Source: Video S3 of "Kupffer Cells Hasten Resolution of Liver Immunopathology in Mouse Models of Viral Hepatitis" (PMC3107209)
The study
The authors transfer virus-specific effector CD8 T cells into transgenic mice whose hepatocytes replicate hepatitis B virus (HBV), and test what Kupffer cells, the resident macrophages of the liver sinusoids, do in the liver disease that follows.

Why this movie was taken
It is the treated half of a pair; the other movie shows a saline-injected mouse. This HBV transgenic mouse received clodronate liposomes, used to deplete Kupffer cells, 3 days before imaging. About 5 minutes before imaging it was infused intravenously with 5×10^7 HBV-specific effector CD8 T cells labelled with the dye CFSE (green). No other label is stated for this movie. Single panel: lobular liver sinusoids of the exteriorised left liver lobe in a living, anaesthetised mouse, by intravital fluorescence microscopy. Acquisition was at 15 frames per second; the printed clock (hours:minutes:seconds,milliseconds) runs from 0.075 s to 30.086 s. Scale bar 50 µm.

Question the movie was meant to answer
How do the transferred CD8 T cells behave in the liver sinusoids of a mouse treated with clodronate liposomes?

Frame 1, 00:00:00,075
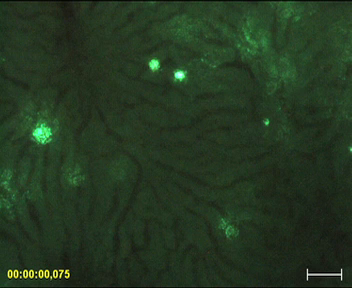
The liver lobule here is made of plates of hepatocytes, faintly visible probably by autofluorescence, separated by sinusoids, the narrow capillaries that stay dark because the blood is unlabelled and absorbs light. Many sinusoids run side by side and converge near the dark region at upper left, probably a collecting venule. Sinusoids normally carry portal and arterial blood slowly toward the central vein, past a fenestrated endothelium and the Kupffer cells lodged within the lumen. The channels here are only about 5–8 µm wide, close to the diameter of an effector T cell, so lymphocytes must squeeze through and touch the wall. In other work, effector CD8 T cells arrest in sinusoids and recognise antigen on hepatocytes.

The experiment asks whether that trafficking changes after clodronate treatment; Kupffer cells carry no label, so their loss cannot be checked here. About five minutes after infusion, only a few CFSE-labelled T cells are distinct: two close together, a small one among the sinusoids, one at the edge, and a broader signal on the left that may be a blurred cell or several. The diffuse, grainy patches are probably T cells deeper in the tissue, though tissue autofluorescence could contribute. One frame cannot separate arrested cells from passing ones.

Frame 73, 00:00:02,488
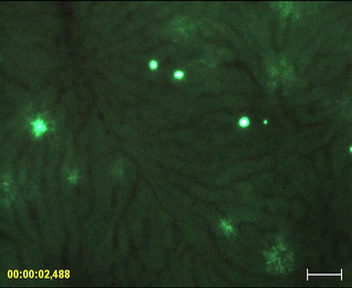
Blood flow is carrying one effector CD8 T cell through a sinusoid while other cells stay put. The cell enters as a diffuse cluster of light, then condenses into a compact round body, as expected if it rises from a deeper vessel where tissue scatters its CFSE signal. This supports reading many of the grainy patches as deep T cells; one upper patch fades and another appears at lower right, suggesting traffic below too.

The cell covers about 60 µm in 1.6 s, far faster than crawling, which in other work takes minutes, so it is being transported passively. It slows as it passes the small stationary cell or fragment, then speeds up, leaving it behind; this probably reflects wall contact or partial narrowing of the lumen. Its course toward the convergence suggests flow toward the collecting venule.

The neighbouring pair hold position, consistent with arrest over these seconds; adhesion and physical trapping remain indistinguishable. The left-hand cell shifts early, then stops.

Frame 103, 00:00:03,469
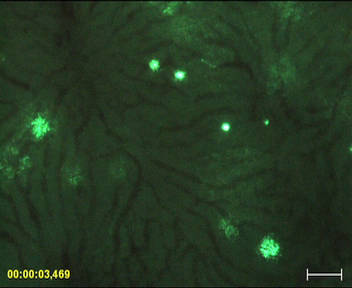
Blood keeps carrying T cells through this lobule, and a second effector cell is now rising from deeper vessels into the superficial sinusoids. At lower right, its scattered CFSE signal tightens and brightens as it advances roughly 15–20 µm toward the converging channels. The focal plane shifted slightly early on, but nearby stationary cells look unchanged afterwards while this signal keeps condensing, so focus alone cannot explain it. This strengthens the reading of grainy patches as deep T cells.

The first moving cell travels about 28 µm in one second, at a nearly steady pace, still well above crawling speed. It probably meets no lasting adhesion here, and both cells' courses favour flow toward the collecting venule.

Deeper traffic also continues: a faint patch between the two moving cells appears and fades within a second, and others emerge at the top and lower left. The neighbouring pair, the small body and the left-hand cell stay put, so arrested and flowing cells coexist in the same flowing network.

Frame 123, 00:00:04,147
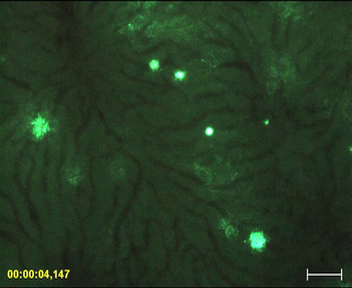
Sinusoidal flow continues to carry both moving T cells, and they change pace along the way, as expected where lumen width, wall contact and red-cell traffic vary. The first cell speeds up from about 27 to 40–45 µm/s and stays compact, so nothing is holding it. The second covers about 20 µm, fastest mid-interval. Its CFSE signal tightens to a bright core, then spreads again while nearby stationary cells look unchanged, so it probably came close to the surface and then dipped or passed behind more scattering tissue; its rise was not a simple one-way ascent.

Deeper T cells probably travel in the same flow: the upper patch extends tens of micrometres toward the presumed collecting venule, another sharpens and shifts that way below the first cell, and the lower-left cluster vanishes within about half a second. The ring-like patch beside the second cell persists, so it may be a separate, arrested deep T cell. The pair, the small body and the left-hand cell still hold against this flow.

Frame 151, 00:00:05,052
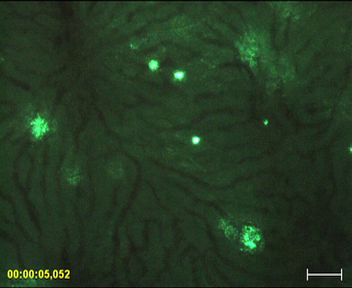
Both moving T cells now show stop-and-go transport rather than smooth carriage by blood. The first cell travels at about 45 µm/s, then brakes over roughly half a second and is almost stationary for the last 0.2 s, while remaining compact and bright. It may have met a narrow segment, stalled red cells or an adhesive stretch of endothelium; so brief a halt cannot separate these or establish arrest. The second cell does the reverse: it holds still for about 0.7 s, then jumps roughly 9 µm as its signal breaks into grains, probably because it dips beneath scattering tissue. Its earlier hold was therefore reversible.

Near the small stationary body, another grainy signal appears, brightens and sweeps some 80 µm toward the top in about 0.6 s, probably a deep T cell in a faster vessel. Its course does not aim straight at the presumed collecting venule, so deeper flow need not follow the superficial pattern. The pair and left-hand cell remain in place.

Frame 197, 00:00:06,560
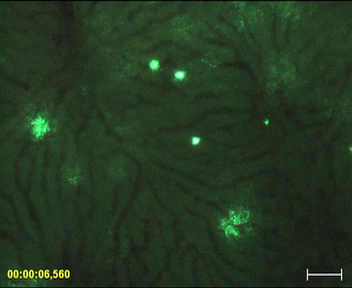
Both travelling T cells are now held up, so their transport has given way to at least short-term retention. The first keeps its position for the whole 1.5 s, as still as the neighbouring pair, making its halt longer than any earlier pause. Adhesion to endothelium or hepatocytes is plausible, but wedging or locally stalled blood would look the same.

The second cell jumps roughly 25 µm in about 0.2 s, then its CFSE signal settles and barely changes for the last 0.8 s. It stays broad and grainy, so the cell is probably still deep, with blood in overlying sinusoids absorbing light and cutting the signal into lobes. It stops right beside the ring-like patch, which seems to brighten as their light overlaps. The patch was already in place while this cell was still entering from the lower right, so it is a separate source, probably another held deep T cell.

Deep flow has not stopped: the upper patch pauses, then moves some 40–50 µm toward the top at around 40 µm/s and fades, away from the presumed venule. The halts are therefore local rather than a lobule-wide loss of flow.

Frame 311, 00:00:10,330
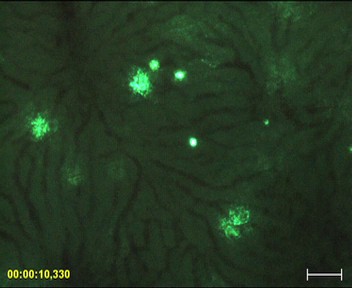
Blood flow brings another T cell through a deeper vessel, while the first travelling cell proves restrained but not firmly arrested. The first cell slides about 4 µm, mostly in the first two seconds at up to 2 µm/s, then almost stops as its outline becomes slightly more oval. The pair beside it stays fixed, so tissue motion cannot explain the shift. The slide is far slower than free transport, yet faster than typical T cell crawling; the cell is probably being pushed through a tight lumen or slipping along weak adhesions until it holds again.

The newcomer appears as a broad, scattered CFSE glow and covers some 90 µm in 0.6 s. It slows abruptly to about 20–35 µm/s on reaching the pair, at about 9.3 s, and stays slow for most of the last second as the glow tightens and brightens, consistent with rising toward the surface. It crosses beneath the pair without displacing them, so it probably runs in a separate vessel, again toward the venule.

The second cell does not move, extending its hold to about 4.6 s beside the ring-like patch.

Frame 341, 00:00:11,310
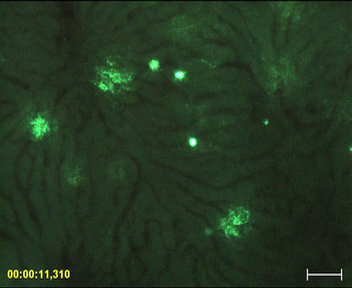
Flow resumes for the newest T cell after a delay just past the pair, so that slowdown was not arrest. It drifts only about 3 µm in the first 0.3 s, then accelerates to roughly 65 µm/s toward the presumed collecting venule. Its CFSE signal spreads into grains as it goes, while the pair stays sharp, so it probably dips deeper or passes beneath more absorbing and scattering tissue, and its earlier rise was only temporary.

Two other signals show that perfusion continues around the retained cells. A faint, broad glow, probably a deep T cell, appears beside the small stationary body, sweeps past the first cell's level at around 100 µm/s and fades. A small, compact object, a T cell or fragment, enters from the lower edge, then slows from nearly 200 to about 100 µm/s as it passes the second cell without displacing it.

The first cell's creep has nearly stopped, and the second cell's hold reaches about 5.6 s. Flow in neighbouring vessels makes a regional stall unlikely, but adhesion, wedging or blockage of a single sinusoid all remain possible.

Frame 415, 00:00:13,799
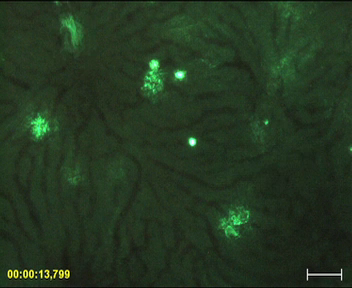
Deep sinusoids keep feeding T cells toward the presumed collecting venule, and a second cell slows where its predecessor did. It approaches from near the small stationary body at roughly 180 µm/s, drops to about 100 µm/s while passing the pair, then to about 30 µm/s just beyond and below it. Repeated slowing at one site suggests a property of the vessel, such as narrowing, joining flows or a bend in depth, more than antigen-specific arrest of each cell. The CFSE signal first tightens, then elongates, consistent with a change of depth.

The predecessor fades at the convergence. Another deep cell comes from the top, accelerates from about 65 to 130 µm/s and disappears there, as drainage into a larger vessel would predict. A streaked signal then appears along the presumed venule, perhaps a T cell in or beneath it.

The first cell barely moves and the second's hold reaches about 8 s, so retention persists amid brisk perfusion.

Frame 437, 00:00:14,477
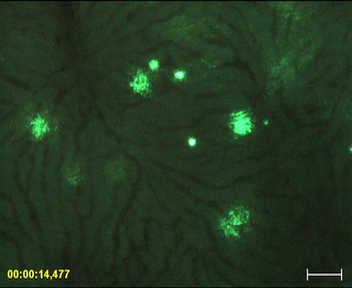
Sinusoidal flow delivers another T cell from the same part of the lobule, while the cell slowed beneath the pair gets under way again. That cell drifts only about 4 µm in the first 0.3 s, then accelerates to roughly 45 µm/s toward the convergence. It repeats its predecessor's delay and release almost exactly, which strengthens the case for a local vessel feature over antigen-specific arrest.

The newcomer's CFSE signal emerges as a wide, faint glow around the small stationary body. Over about half a second it brightens and narrows with little lateral travel, as expected if the cell rises nearly straight toward the surface. It then moves about 12 µm toward the convergence in the last 0.15 s, leaving the small body in place, so the two probably lie at different depths.

The streak in the presumed venule advances at least 40 µm toward the convergence within 0.15 s, then fades. It is probably a T cell carried at several hundred µm/s, much faster than in the sinusoids, as expected where many of them drain together. The dark vessel itself therefore flows toward the convergence, where blood probably descends into a deeper vein. The first and second cells remain held, now for about 9 s each.

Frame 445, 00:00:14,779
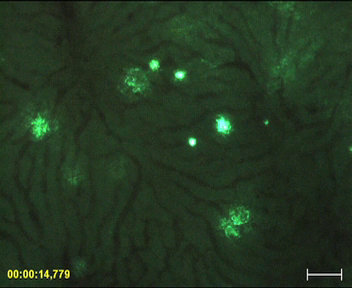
Blood carries the newest T cell on along a bent course while it rises into shallower vessels. It covers about 21 µm in the first 0.15 s, obliquely toward the first cell, then about 14 µm back away from it, still heading toward the convergence. Nearby arrested cells do not shift, so this turn is not tissue motion; it probably follows a bend or junction in the sinusoids. Its CFSE signal tightens to a bright core, as expected with less blood and tissue above it. At roughly 90–140 µm/s it shows no sign of adhesion.

The cell ahead of it does the opposite. Beyond the pair it advances only about 7 µm while its signal spreads and dims, so much of its travel is probably downward, repeating its predecessor's fading there. A faint, probably deep T cell also enters from the lower edge and heads toward the convergence at roughly 130 µm/s. The first and second cells and the pair stay held amid this traffic.

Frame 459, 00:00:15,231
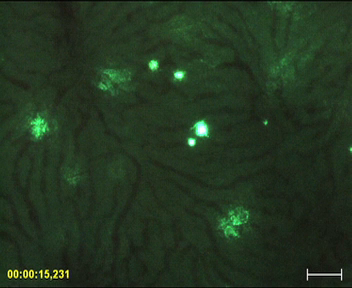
Sinusoidal flow carries the newest T cell past its bend and up to the held first cell, at a fairly steady 75–90 µm/s. It covers about 33 µm without any lasting pause, so nothing here suggests adhesion. Its CFSE signal becomes rounder and brighter, consistent with continued rise into shallower sinusoids. Its centre is now about 24 µm from the first cell, which moves no more than the pair does; whether they share a channel is not yet clear.

The cell beyond the pair is released again, moving about 30 µm toward the convergence and speeding up from roughly 50 to over 100 µm/s. It brightens briefly before spreading and dimming, so my earlier suggestion of a mainly downward path was too simple: lateral transport resumes, probably with changing depth or overlying tissue.

The faint cell from the lower edge travels nearly 30 µm at about 125 µm/s and fades, probably deeper. The second cell stays held, now for over 9 s.

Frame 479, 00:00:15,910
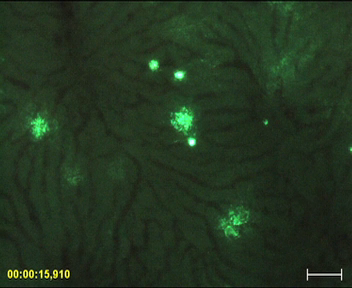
Blood carries the newest T cell past the held first cell without displacing it, but this cell now slows and probably sinks. Its speed falls to about 35 µm/s alongside the first cell, then recovers to about 60 µm/s, with no full stop. This suggests flow resistance or brief wall contact more than firm adhesion. The two centres never come closer than about 23 µm before separating, so they probably occupy different sinusoids, although light scatter blurs the newcomer's true edge. Its CFSE signal breaks into grains while the first cell stays sharp, as expected if it dips beneath blood and scattering tissue rather than a focus shift, so its earlier rise has reversed.

The cell beyond the pair reaches the convergence, disperses and is lost by 15.7 s, as its predecessor was. This further supports drainage into a deeper collecting vessel. The second cell's hold reaches about 10 s, so retention and transit continue side by side.

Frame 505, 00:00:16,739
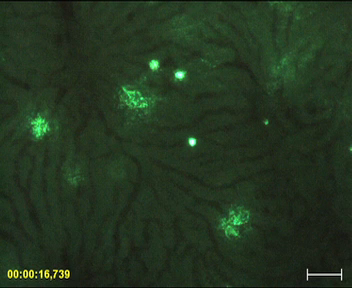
Blood flow sweeps the newest T cell away from the held first cell, so its slowing there was only a brief delay. It covers roughly 75–80 µm toward the convergence in 0.83 s, accelerating from about 50 to 120–130 µm/s and showing no full stop. Such rapid release argues against firm adhesion.

Its CFSE signal spreads into dim grains, then partly gathers into bright strands, while the pair and first cell stay sharp. This probably means that it runs deep, its light filtering between blood-filled sinusoids, with changing depth or overlying tissue.

It is now just beyond and below the pair, near where two predecessors were delayed, yet still moves at about 120 µm/s. A fixed narrowing there is therefore less secure; it may follow another branch, or the earlier delays reflected transient cell traffic.

A faint glow, probably another deep T cell, appears and vanishes at the right edge within about a quarter-second. The second cell's hold reaches about 11 s, and the first stays put.

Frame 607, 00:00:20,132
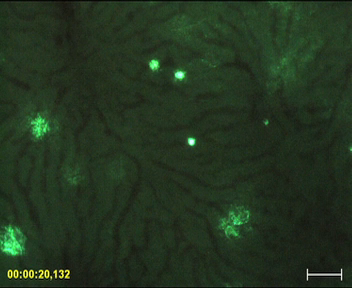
Blood drains the last fast T cell out of the superficial network, as it did its predecessors. Within about 0.5 s, only a faint haze remains near the convergence, consistent with the cell passing into a deeper or larger vessel.

The presumed venule carries T cells to the same place. A dim signal enters at its upstream end at 17.8 s and drifts toward the convergence until 18.1 s. A brighter streak follows at 18.9–19.1 s, advancing about 40 µm in 0.08 s, near 500 µm/s, before it disperses. The elongated shape fits fast flow. Venule and sinusoids thus drain toward one point, where the vessel probably dives, rather than along the venule toward the top.

Delivery continues: a broad, grainy CFSE signal, probably another deep T cell, enters from the lower edge among the left-hand sinusoids at 19.7 s and sweeps about 75 µm sideways at roughly 165 µm/s, with no sign of adhesion.

The first cell edges only about 1 µm toward the convergence, near the measurement limit, while the pair stays fixed. The second cell's hold reaches about 14 s. Two faint patches among the left-hand sinusoids also stay put, possibly deeper retained T cells or autofluorescence.

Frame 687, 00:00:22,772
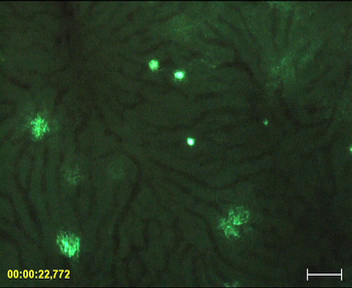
Blood now feeds T cells through the left-hand side of the lobule, where flow also runs broadly upward toward the level of the presumed collecting venule. The cell that swept in at lower left turns and travels about 65 µm at roughly 150 µm/s along the edge of the view, then slows and dims until 20.9 s. From 21.1 to 21.5 s a faint, broken glow appears just ahead of where it faded, below the left-hand cell. It is probably the same cell, back in view but deeper, though another cell is possible.

A further T cell enters from the lower edge at 21.9 s. Its CFSE signal brightens as more of it comes into view, and it then covers about 50 µm in the last 0.45 s, near 115 µm/s, with no sign of adhesion. The signal is split into strands running roughly parallel to the local sinusoids, supporting a deep cell whose light is filtered by overlying blood.

The left-hand cell, pair and first cell show no resolvable displacement, and the second cell's hold reaches about 17 s, so fast transit and retention still coexist.

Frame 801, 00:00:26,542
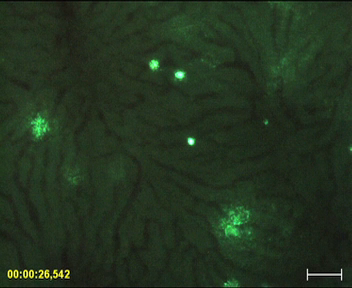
Blood carries the left-hand T cell deeper and out of view, while another probably arrives beneath the held second cell. The left-hand traveller slows from about 115 to roughly 60 µm/s as its CFSE signal breaks into strands, dims and spreads among the sinusoids, and only haze remains by 24.7 s. Nearby held cells stay sharp, so this probably reflects descent beneath more blood and tissue rather than a focus shift. A second, fainter glow appears beside the traveller at 22.9 s, runs about 45 µm away from it toward the left edge in 0.4 s, and fades by about 23.5 s. It is probably another deep cell, taking much the same path as the earlier lower-left cell, so one stream divides into at least two routes. The two faint left-hand patches outlast these passages, so they are not their residue.

From about 25.5 s, a broad glow appears below and beside the second cell, then overlaps it and brightens its lower lobe. The second cell's lobed pattern stays in place, favouring a separate deep newcomer over release, and its hold reaches about 21 s. The first cell and the pair remain held. A patch at the lower edge also persists and brightens, perhaps another retained T cell.

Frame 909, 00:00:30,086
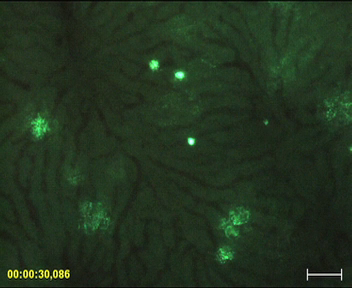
Sinusoids keep both delivering and releasing T cells to the end. The newcomer below the second cell is swept about 100 µm in 0.6 s toward the convergence and is lost, while the second cell's pattern stays in place, confirming separate cells and a hold of about 24 s. The lower-edge patch I suggested was retained brightens, breaks free and advances about 40 µm in the last 0.3 s, so its stay of several seconds was reversible.

Another T cell enters at lower left, tightens, then spreads as it travels, probably dipping deeper. A deep cell that emerges beside the small body takes the opposite way: it crosses about 100 µm to the right edge at roughly 80 µm/s, away from the convergence. A fainter signal appears separately some 90 µm away and moves beneath the pair, so these are probably two cells. Deep vessels on that side probably drain elsewhere.

The first cell, pair and left-hand cell remain held. If clodronate depleted Kupffer cells, retention over seconds does not strictly require them; whether its frequency changed needs counts from both treatments. Adhesion, wedging and antigen recognition remain indistinguishable.

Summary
Hepatic sinusoids carry blood slowly through narrow channels, where effector CD8 T cells touch the wall and can be retained or swept on. Here both happen together. The neighbouring pair holds from 0.075 to 30.086 s, and the left-hand cell holds after an early shift. Flow carries a first cell through the lobule at about 27–50 µm/s until it halts near 4.8 s; it then slides about 5 µm by 10.3 s, edges some 3 µm further by 23 s, and stays fixed to the end. A second cell moves in stop-and-go steps, then holds for about 24 s beside a patch that was there before it. Meanwhile other T cells, probably in deeper vessels, keep arriving and move mostly toward the convergence at about 30–180 µm/s; a few go toward the top or right edge instead. Brief streaks enter along the presumed venule and run to the same convergence at up to about 500 µm/s, so sinusoids and venule probably drain there into a deeper vein. Two cells are delayed just below the pair near 9.3–10.7 s and 13.3–14.2 s, then released. Another passes the first cell with only a brief slowing (15.2–16.7 s). Delivery continues at 30.086 s, so perfusion never stops.

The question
The movie answers this partly. After clodronate treatment, transferred T cells either pass through with the blood or stay put for seconds to at least 30 s. The pair, present from 0.075 to 30.086 s, shows retention; the first cell at 5.052, 14.477 and 30.086 s shows a halt after transport; the cell near it at 14.477 s, beyond the pair by 16.739 s, shows transit. The authors count a T cell as sticking if it adheres for at least 30 s; the pair and left-hand cell just reach that length, while the first and second cells can be followed for only about 25 s. Retention is therefore possible in this treated mouse. The companion saline movie shows the same mixture, with at least nine bright objects held for its whole 30 s beside passing cells. One field per treatment, with some objects possibly fragments, cannot show whether clodronate altered the frequency: that needs more fields and counts of passing cells. The movie does not verify Kupffer cell loss, and it cannot separate adhesion, wedging or antigen recognition, or show killing.

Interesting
1. The first cell halts abruptly, slides at up to 2 µm/s near 7 s, then edges on at about 0.2 µm/s while its neighbours stay fixed. CD8 T cells patrolling mouse liver average about 3–9 µm/min [PMC3743839], so the slide is too fast for crawling, while the late drift is close to that range. This could be weak adhesion, squeezing through a tight lumen or the start of crawling; in other work, effector CD8 T cells dock on platelets in liver sinusoids before crawling [PMC7527534]. The motion is clear, the cause unknown. Label platelets and plasma, block CD44 or deplete platelets, and compare with T cells of irrelevant specificity.

2. Two T cells slow abruptly at the same spot below the pair, then leave toward the convergence; a third crosses nearby fast. A junction, a bend in depth or transient cell traffic could explain this. Confidence is moderate. Map the vessels with fluorescent dextran and track inert beads of lymphocyte size.

3. Many signals are roughly 25–35 µm wide, well beyond one T cell. I favour scatter from deep cells, because the first cell condensed from such a signal and a momentary focus change at 2.4–2.5 s tightened several held patches, but T cell clumps that lodge mechanically remain possible. Confidence is moderate. Use two-photon z-stacks and mix T cells labelled with two dyes.

